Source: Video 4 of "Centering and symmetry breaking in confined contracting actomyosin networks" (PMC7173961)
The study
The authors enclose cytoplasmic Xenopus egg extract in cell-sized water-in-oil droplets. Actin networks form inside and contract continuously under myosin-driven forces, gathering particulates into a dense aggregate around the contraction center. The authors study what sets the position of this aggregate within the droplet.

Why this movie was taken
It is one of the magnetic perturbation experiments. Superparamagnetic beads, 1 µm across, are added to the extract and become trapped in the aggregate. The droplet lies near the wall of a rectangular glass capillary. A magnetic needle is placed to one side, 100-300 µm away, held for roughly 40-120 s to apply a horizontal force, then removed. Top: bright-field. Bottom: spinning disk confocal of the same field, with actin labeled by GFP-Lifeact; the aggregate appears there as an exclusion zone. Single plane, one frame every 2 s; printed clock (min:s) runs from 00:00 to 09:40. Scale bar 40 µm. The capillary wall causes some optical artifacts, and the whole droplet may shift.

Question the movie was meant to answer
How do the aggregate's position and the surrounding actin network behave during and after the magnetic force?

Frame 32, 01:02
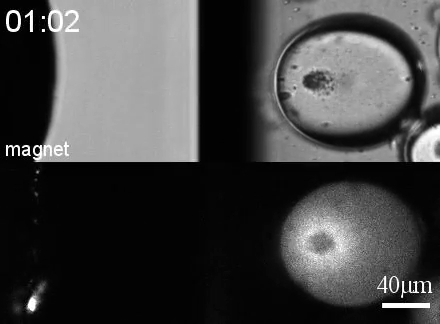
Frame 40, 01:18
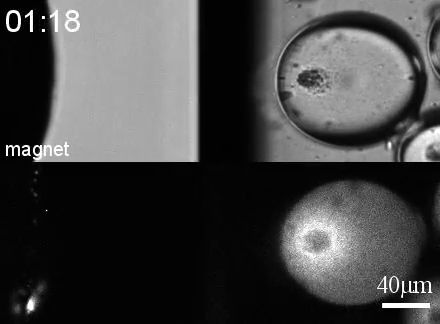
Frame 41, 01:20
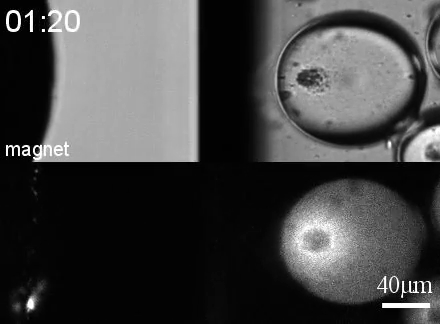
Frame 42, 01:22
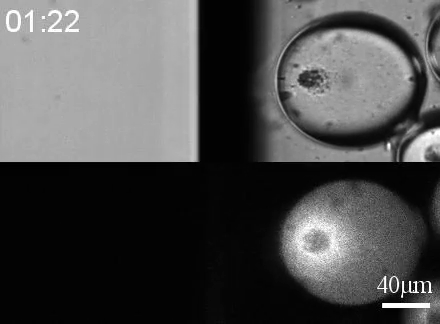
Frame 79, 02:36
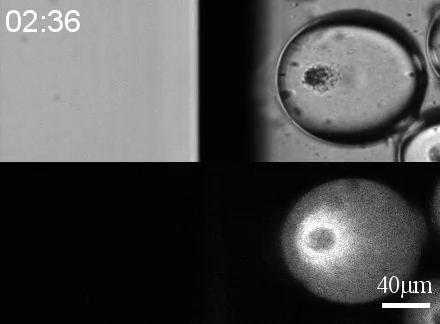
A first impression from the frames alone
The aggregate recoils slightly, pauses about half a minute, then starts its return as dense actin withdraws from the near boundary. Seen (notes): after release the aggregate slips back only 1-1.5 µm, stays about 27 µm off center until about 02:02, then moves inward while GFP-Lifeact beside the near boundary falls to little more than half. A smooth centering force acting on a viscous body predicts movement at once, fastest at the largest offset. Inference: compressed network may be wedged against or transiently bound to the interface, so release is a detachment or remodeling step. Alternatively, the far-side network, drawn out by the pull, needs about one turnover time to rebuild before it can produce a net force. The first idea makes the interface a competitor to centering, and a longer pull or closer approach might then convert a centered state into a polar one.

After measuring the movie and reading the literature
Pulled aggregate pauses before returning to centre
In one artificial cell whose central clump was dragged aside by a magnet and let go, the clump slipped back slightly, stood still for about half a minute, and started home about 10 seconds after the actin at the nearby wall began clearing.

These droplets hold a contracting actin network that keeps a clump of particles at the centre. A magnet drags the clump toward one wall and is withdrawn, and the paper asks how the clump returns. The first reader noticed that the return does not start smoothly.

That is confirmed, in the one recentering movie released. After release the bead cluster slips back 2.5 µm, the actin-free hole around it only about 1.2 µm, so part of the slip is beads relaxing inside the clump. Both then stand still until 118.5 s (117.5-119.5), about 37 s after release, and then speed up for two minutes. The other magnet movie also shows a recoil and a shorter stop, but then drifts to the wall.

The actin between clump and wall stays bright during the pause and then falls to about 60%. It fades as a front travelling inward from the wall at 16 µm/min, leaving the wall at about 105 s by extrapolation; wall strips are half dim at 108-112 s. By that measure the rim clears 6-13 s before the clump moves. But the outermost strips begin to dim at 90-94 s, so there is no sharp detachment. The opposite edge does not dim.

Whether the network is attached to the wall was not seen and cannot be tested here. I tried to measure actin flow in the gap. Nominally it was not zero during the pause (3.7-6.0 µm/min inward), which speaks against a stuck network, but the method failed in a region where contraction is expected, so it decides nothing. The favoured explanation, at about even odds, is that network pressed to the wall holds the clump until it separates. For it: the wall-first order, a network edge that creeps at 1.2 and then retreats at 9-11 µm/min, simulations without wall contact that show no such standstill, and the other movie, where the gap never clears. Rebuilding of the far-side network is weaker, because the far signal has no step and turnover rates hardly matter in the simulations, but it is not excluded.

The paper reports much of this. Figure 3c plots this movie with a reorganization phase, as a ramp that hides the recoil and pause. A supplementary kymograph shows near-side actin falling as velocity rises. The paper proposes a wall clutch without applying it to this delay. A related study cut the wall-side network by laser and saw the cluster return at once. The observation is real; what is new is finer timing in one droplet of an already proposed mechanism.

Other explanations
(a) Far-side network must rebuild first (about one turnover, ~1 min). For: timescale; far-side signal creeps from about 80 to 85 over 100-170 s. Against: no step at 118 s; left/right ratios at 17-28 px unchanged at onset; in the authors' simulations assembly and disassembly rates hardly matter. About 22%.
(b) Gradual clearing: a freely contracting but compressed network needs time before the force imbalance is large. For: rim dims from soon after release, nominal gap flow is not zero, simulated curves have a brief shoulder. Against: no half-minute standstill in those simulations. About 13%.
(c) Residual magnetic force from the retreating needle. For: needle is unseen once out of view. Against: recoil is immediate and finished in about 12 s; a 25 s balance is unlikely. About 7%.
(d) Viscoelastic relaxation alone: explains the fast recoil, not the later acceleration. About 5%.
(e) Focus, bleaching, drift: controls flat, two trackers agree. Under 3%.

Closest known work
Nearest: PMC7173961 (source, opened): same movie, reorganization phase, near-side depletion and clutch idea. Left as new: the recoil split between beads and exclusion zone, the flat pause with a dated end, and rim-before-aggregate order, in one droplet.
PMC7295813 (opened, passages): actomyosin bridges hold a cluster toward the wall; cutting the network by laser sent it centre-ward at once. Same: loss of a wall link frees centering. Differs: laser cut, wave-driven extract, no magnetic pull or spontaneous delay.
PMC13639344 (review, opened, passages): bridge versus wave competition; no magnetic pull in the passages found.
PMC10575873 (abstract only): recoil of a probe in a viscoelastic fluid; generic parallel for the recoil.

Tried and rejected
Focus or illumination change. Continuous inward motion from release. Near-aggregate asymmetry as trigger: ratios at 17-28 px do not change at 118 s; only the 28-34 px ring drops, between 132 and 156 s. Unzipping from one angle: onsets 96-114 s at the near wall, too scattered. Gap flow by image correlation: failed its real control. First Video 5 exclusion-zone track used a wrong start, redone; late Video 5 gap values may be clipped.

